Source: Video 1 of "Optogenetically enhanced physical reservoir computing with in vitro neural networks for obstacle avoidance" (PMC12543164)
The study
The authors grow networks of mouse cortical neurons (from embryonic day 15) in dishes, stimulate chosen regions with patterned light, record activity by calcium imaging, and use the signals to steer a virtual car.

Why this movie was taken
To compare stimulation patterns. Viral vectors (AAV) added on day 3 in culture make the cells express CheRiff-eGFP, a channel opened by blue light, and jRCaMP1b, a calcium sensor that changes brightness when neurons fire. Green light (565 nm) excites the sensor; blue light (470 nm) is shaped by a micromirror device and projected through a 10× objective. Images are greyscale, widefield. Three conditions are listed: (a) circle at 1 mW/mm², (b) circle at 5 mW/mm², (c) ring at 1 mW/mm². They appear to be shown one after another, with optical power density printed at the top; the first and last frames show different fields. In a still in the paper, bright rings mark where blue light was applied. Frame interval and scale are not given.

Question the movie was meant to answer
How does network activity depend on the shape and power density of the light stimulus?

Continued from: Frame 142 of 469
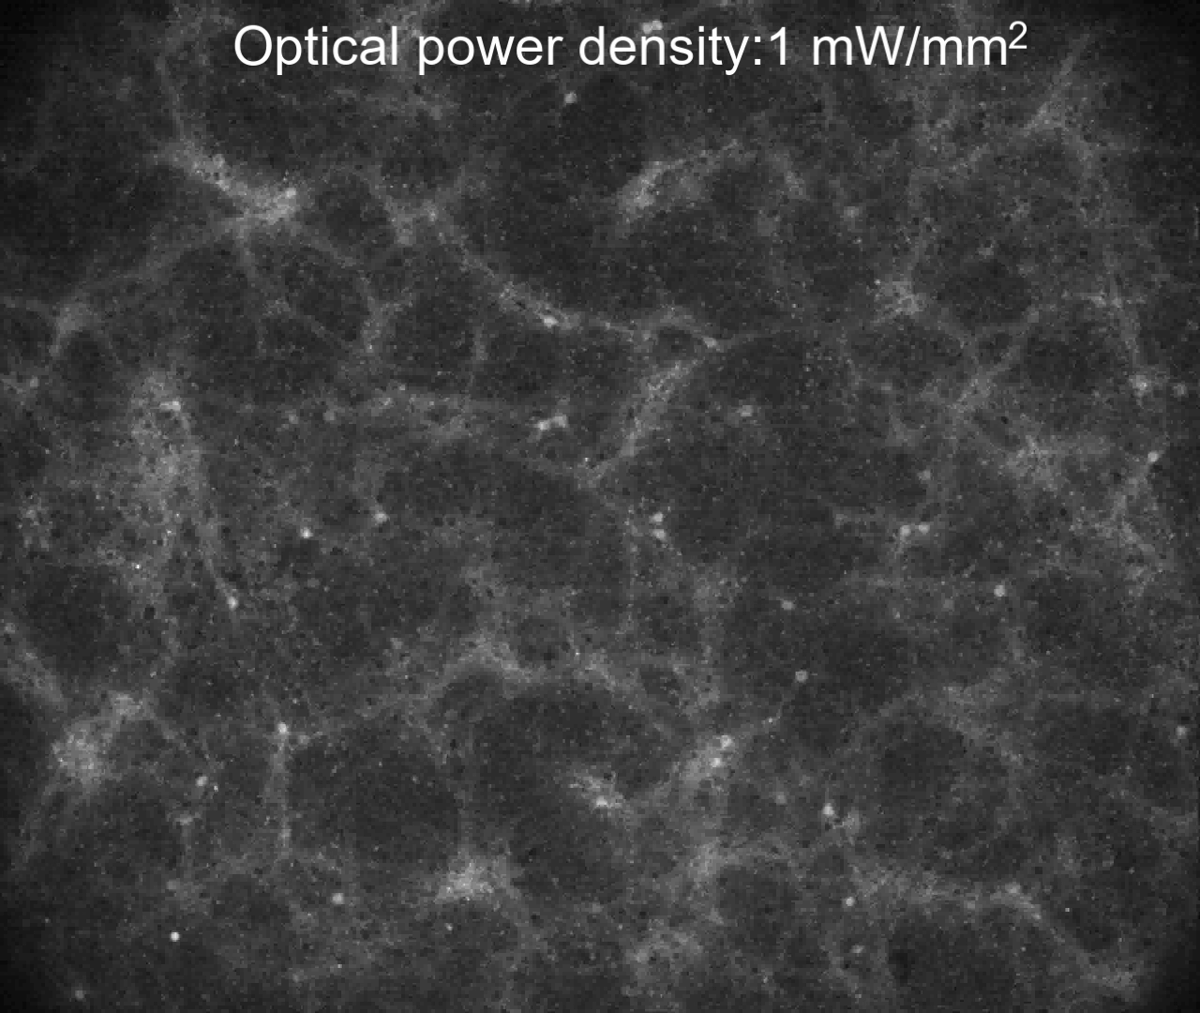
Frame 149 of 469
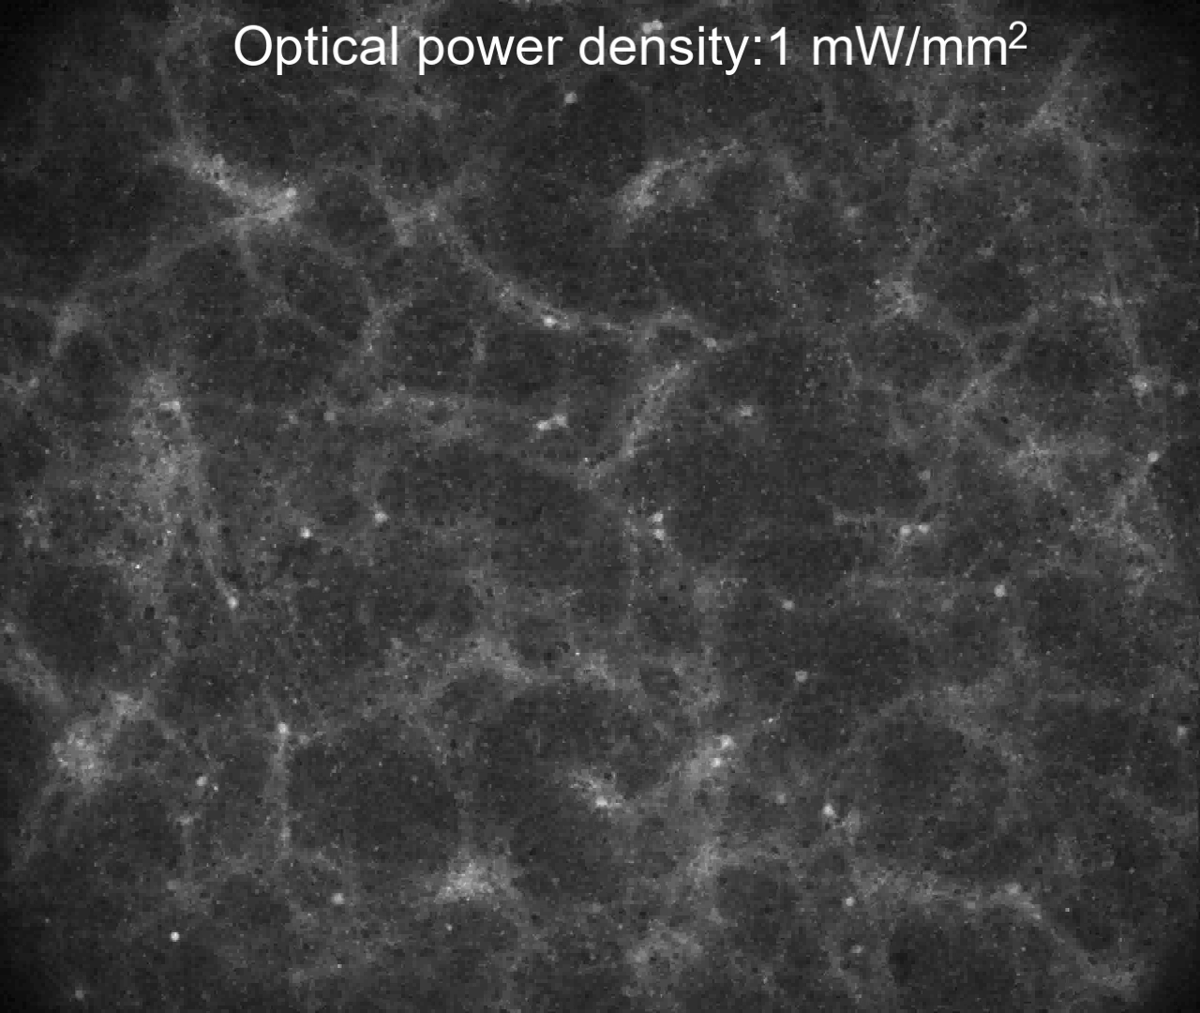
The network receives a fifth blue pulse, as regularly spaced as the others, and again only directly lit cells respond. In the weaker phase of the flash, CheRiff-eGFP shows which membranes can be driven: the bundle's lower end, a strand running from it to the soma pair, and fine neurites across gaps that look almost empty in the jRCaMP1b signal. Light therefore probably depolarises axons of passage as well as local cells, so spikes could reach scattered, distant somata. None visibly brightens, whereas the soma pair ends another step higher.

The five pulses together have raised the pair roughly 10–20%, in steps that follow the light, and this is the clearest sign so far that CheRiff is exciting these cells. The glow itself varies from pulse to pulse, sometimes brighter first and sometimes later, which fits pulses falling across camera exposures better than a neuronal time course. Five similar outcomes make one unlucky refractory moment a poor explanation for the missing network burst: at this power the excitation stays local.

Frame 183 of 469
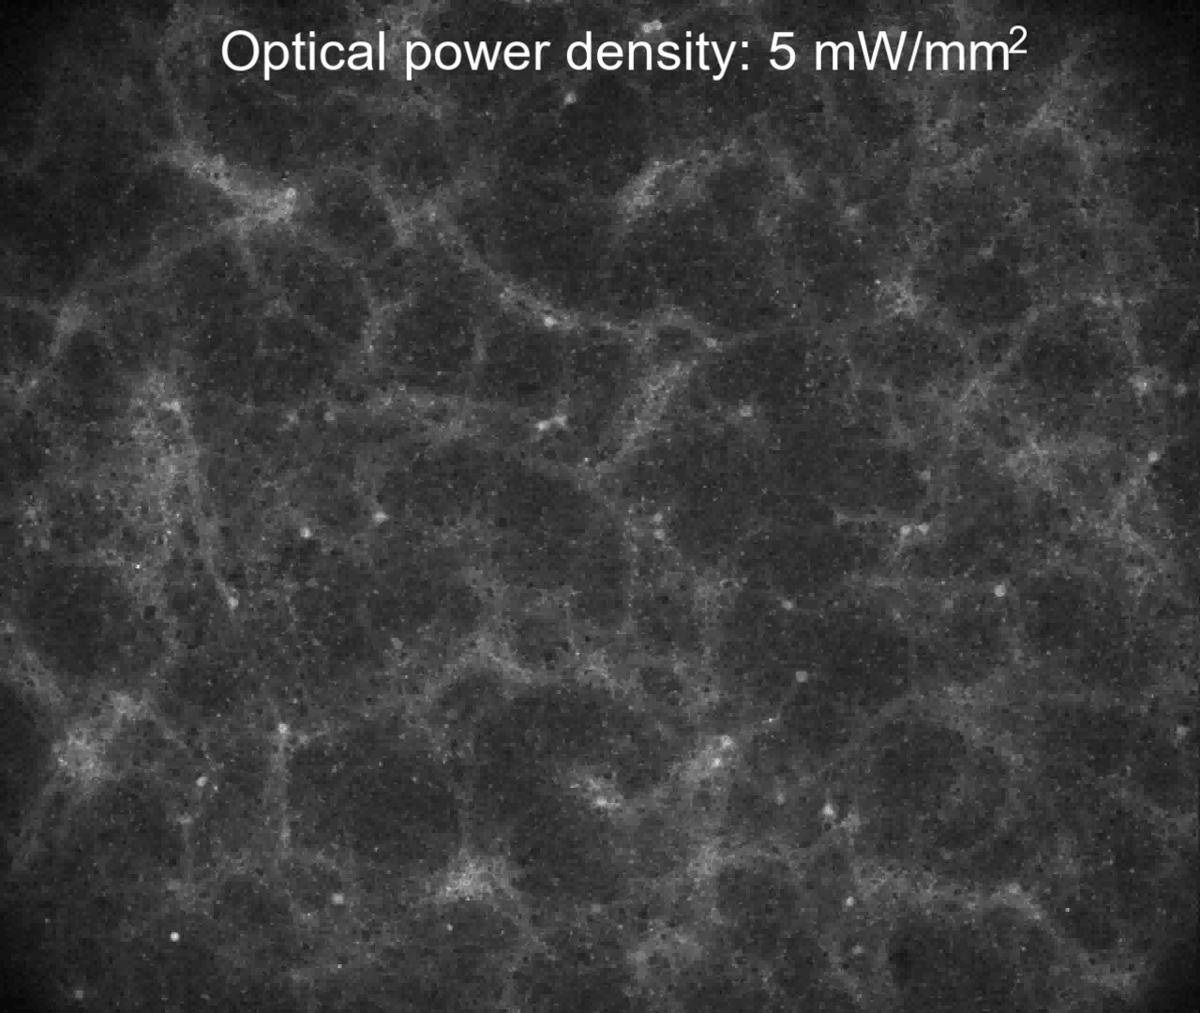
The network stays at rest as the series moves from the 1 to the 5 mW/mm² condition. No sixth pulse comes and no delayed burst follows; the soma pair inside the lit patch and the spot on the bundle keep their raised jRCaMP1b signal until the new label appears. At that moment they drop in one step to about the level they had before the first pulse, while most unlit somata barely change. The same bundles and somata are present, so the two powers can be compared in the same cells.

A step confined to the previously stimulated cells probably marks a cut between recordings made with those cells at rest. It also strengthens the case that the 1 mW/mm² pulses had loaded them with calcium, because bleaching or a focus shift would not selectively undo their gain. How long they took to recover, and in which order the recordings were made, is not shown.

In other work, CheRiff is half-activated at about 0.2 mW/mm² (PMC10558203), so stronger light may add little current in strongly expressing cells at the disc's centre. It should mainly recruit weakly expressing cells and those reached by scatter, a wider group that might ignite a burst.

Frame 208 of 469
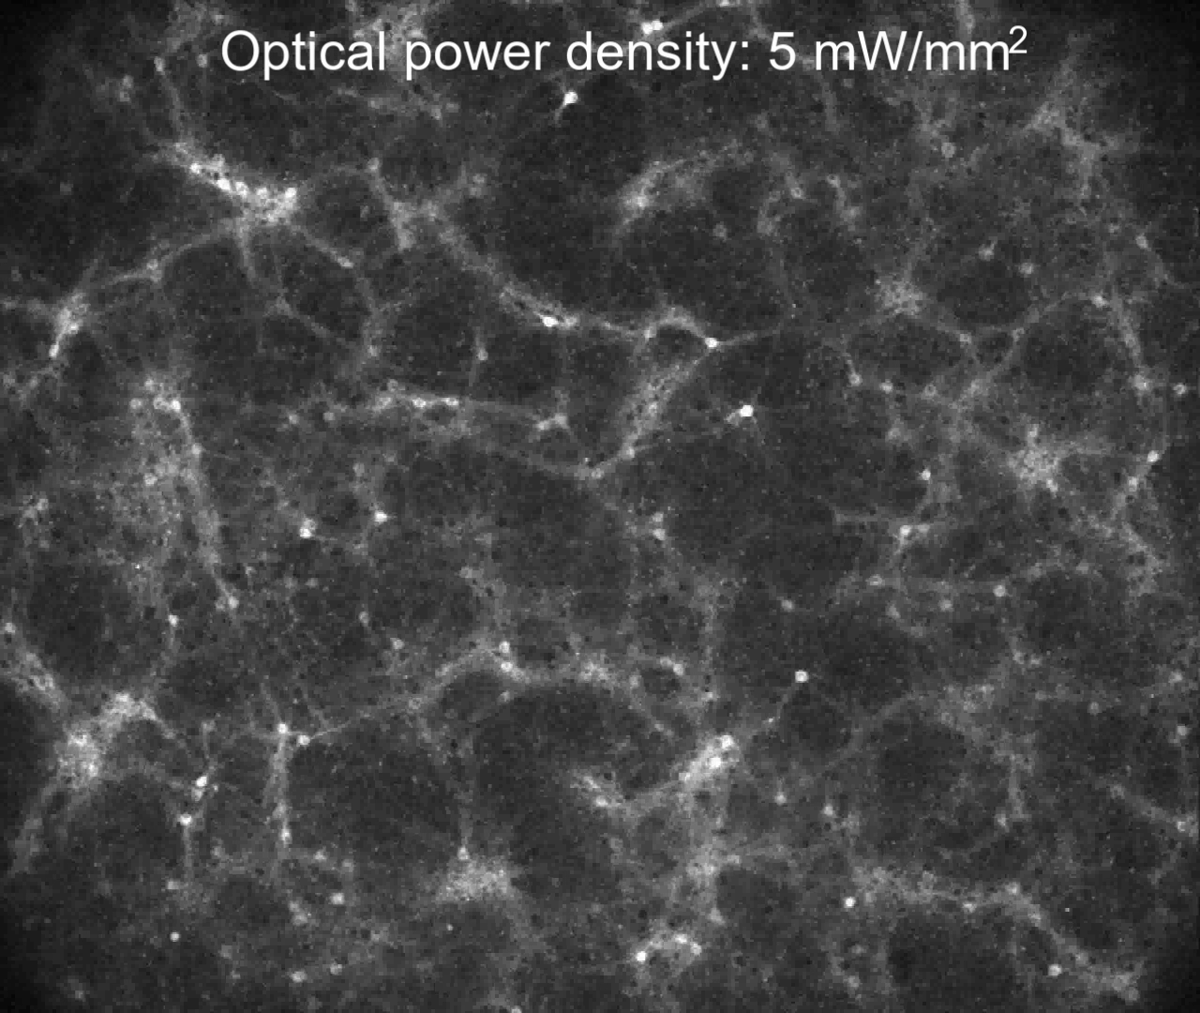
The network now answers blue light with a culture-wide calcium rise, the first of the series. The 5 mW/mm² pulse drives CheRiff in the central disc. Soon after the glow vanishes, jRCaMP1b is already brighter in neurite bundles and in distant soma clusters, and many somata keep brightening up to the current frame. Cell-poor gaps stay dark and a few bright spots do not rise, so this is calcium rather than leftover glow or a change in exposure.

Near and far cells brighten together, with no visible wavefront, so any spread was faster than the sampling or hidden by the flash. Stronger light probably pushed enough neurons to fire together to ignite recurrent excitation. CheRiff closes quickly, so the continued rise suggests sustained firing, although slow jRCaMP1b kinetics may add to it. Scattered blue light may also have driven distant cells directly, and a single response cannot exclude a chance burst. Repeats will test both power and timing.

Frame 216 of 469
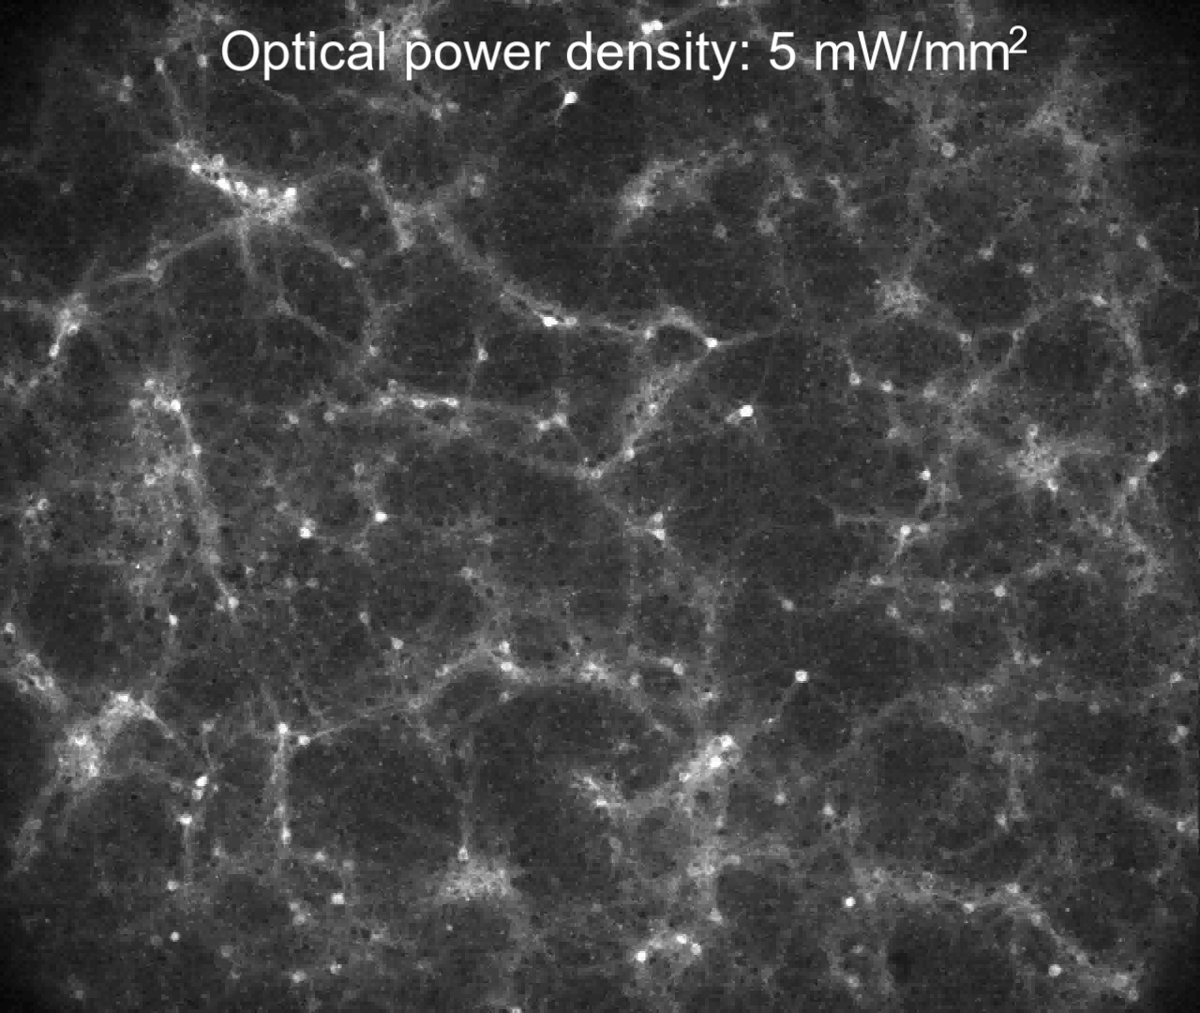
The network takes a second 5 mW/mm² pulse while its calcium is still raised, and the directly lit cells gain most. After the flash, the soma pair inside the disc is roughly 15–20% brighter than before it, and the spot on the lit bundle also rises. Distant somata gain only a few percent, about what their slowing climb from the first response would give, and the neurite mesh holds its jRCaMP1b signal.

The pulse has therefore probably fired the lit cells again, as each pulse seemed to do at 1 mW/mm², without igniting a second culture-wide burst. A small new network response could be hidden in the distant cells' continuing rise. Depleted transmitter and calcium-activated potassium currents could both limit a second burst soon after the first, while leaving lit cells able to respond to CheRiff.

The expanding, saturated glow leaves no matching calcium patch, so it reflects light intensity and scatter, not spreading excitation.

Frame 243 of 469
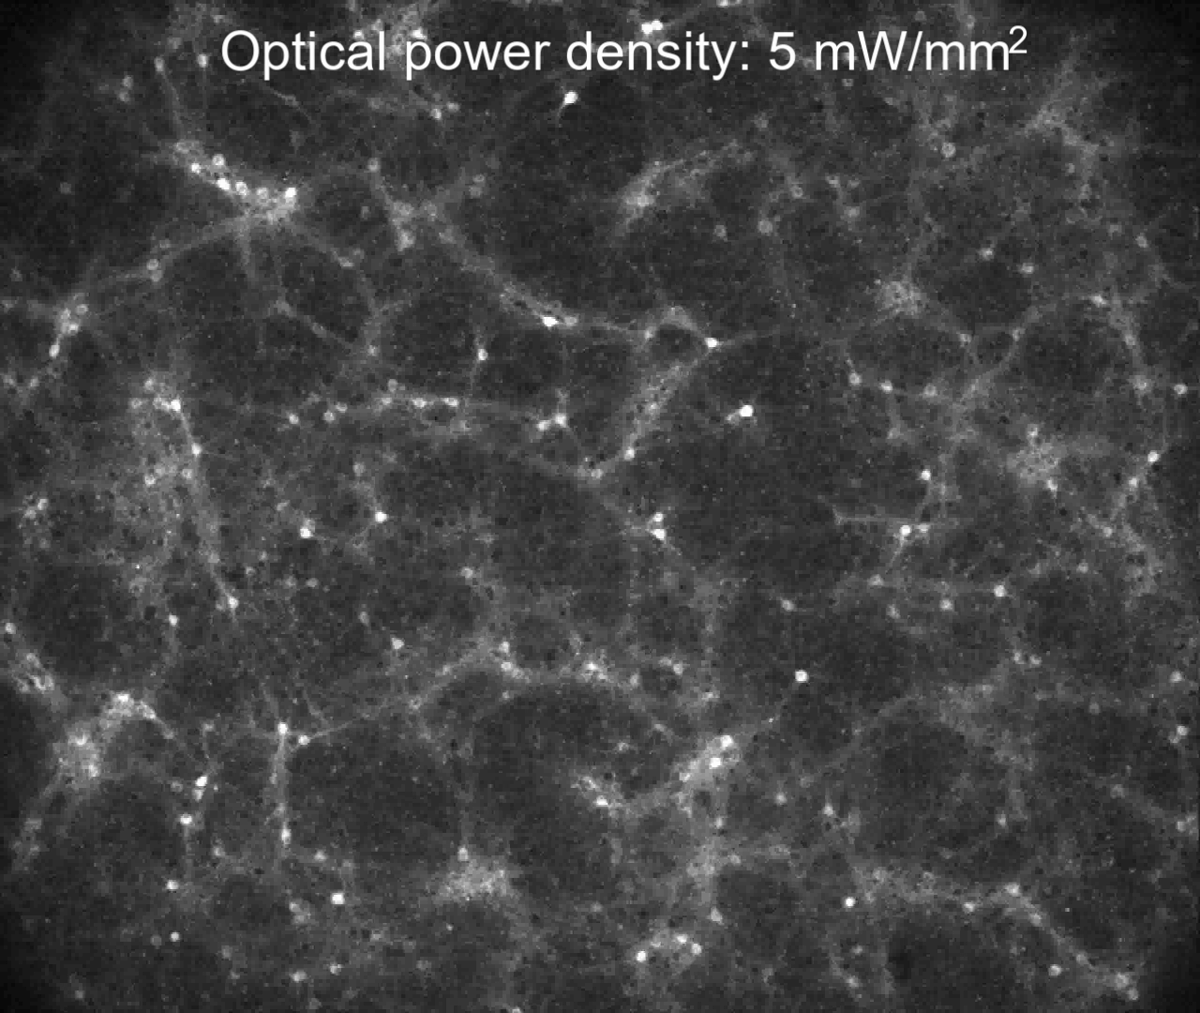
The network begins to recover from its burst, then takes a third 5 mW/mm² pulse that again raises calcium only in directly lit cells. Between the second and third pulses, neurite bundles across the culture fade gradually, losing about a fifth of their rise, while somata stay nearly as bright. Calcium is probably clearing faster from thin processes, with their high surface-to-volume ratio, although continued firing could also hold somata up.

The third pulse does not reverse the fade in distant mesh, and distant somata do not rise. The soma pair inside the disc, however, steps up by a further 8–9%, so CheRiff still excites the cells it reaches. The network is therefore not silenced because its lit cells stop responding; more probably it is refractory, through depleted synaptic vesicles or calcium-activated potassium currents.

One network response in three pulses still leaves a chance burst possible, whereas the steps in the lit cells follow every pulse.

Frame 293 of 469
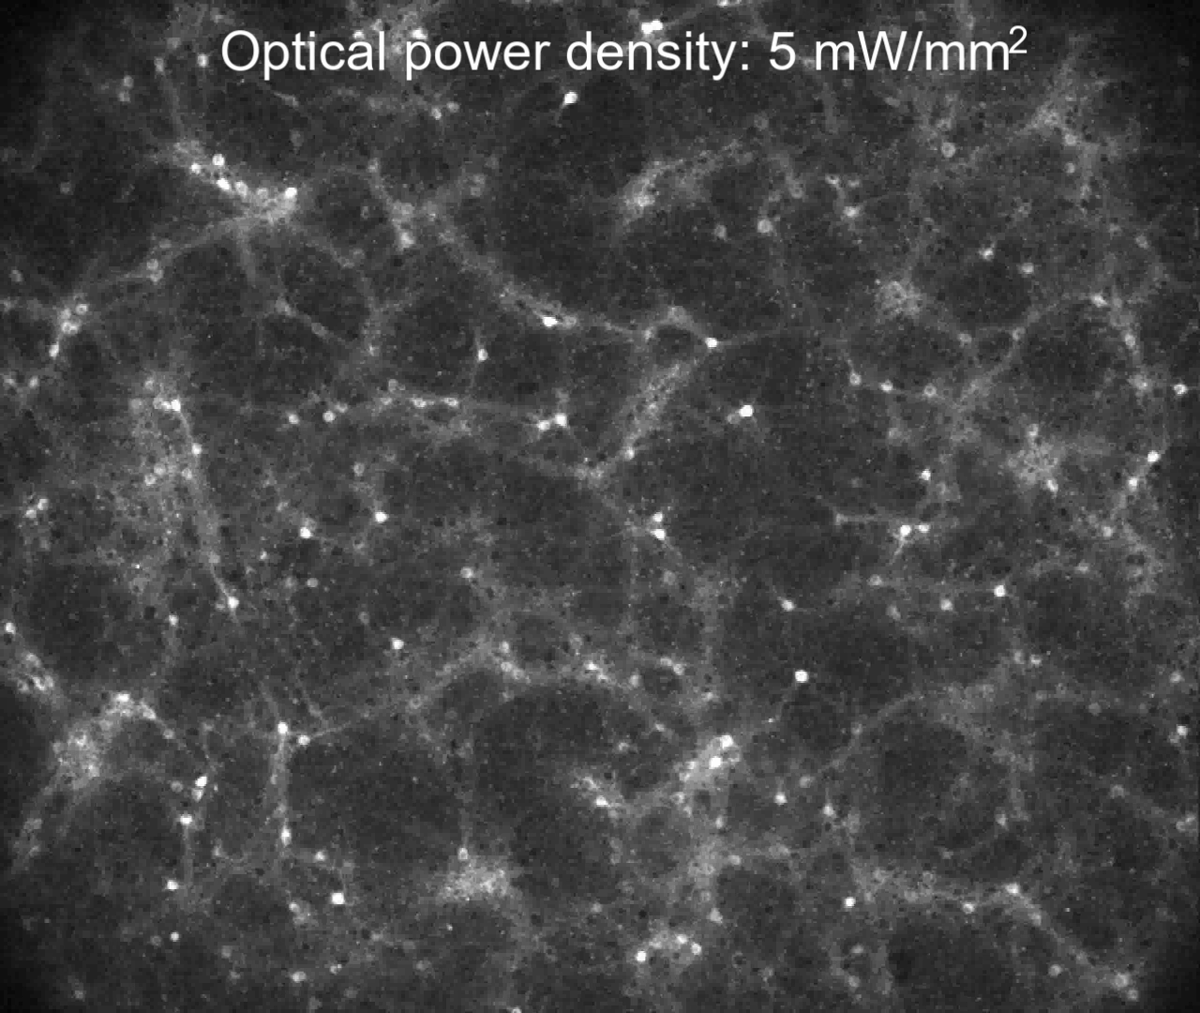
The network settles without another culture-wide burst, but a minority of its somata slowly gain calcium. No further pulse comes in this stretch, although one would have been due at the earlier spacing. A slight brightening of the whole field, shared by spots that never responded, is probably an imaging change. Beyond it, about one soma in fifteen rises by at least 10% over many frames; these cells are scattered, and several sit together far from the lit disc. Some bundles meanwhile fade a little relative to the field.

CheRiff closes within tens of milliseconds, so these late rises are not direct light drive. The cells may be firing tonically after the burst, filling through internal calcium stores, or failing to extrude their load; the movie cannot separate these. Unlike a network burst, they rise slowly and only in some cells.

The first 5 mW/mm² response therefore remains the only clear network event. Recovery from synaptic depression may be incomplete, or recurrent excitation may not start without strong synchronous drive. The absence of spontaneous repeats modestly supports light as that response's trigger.

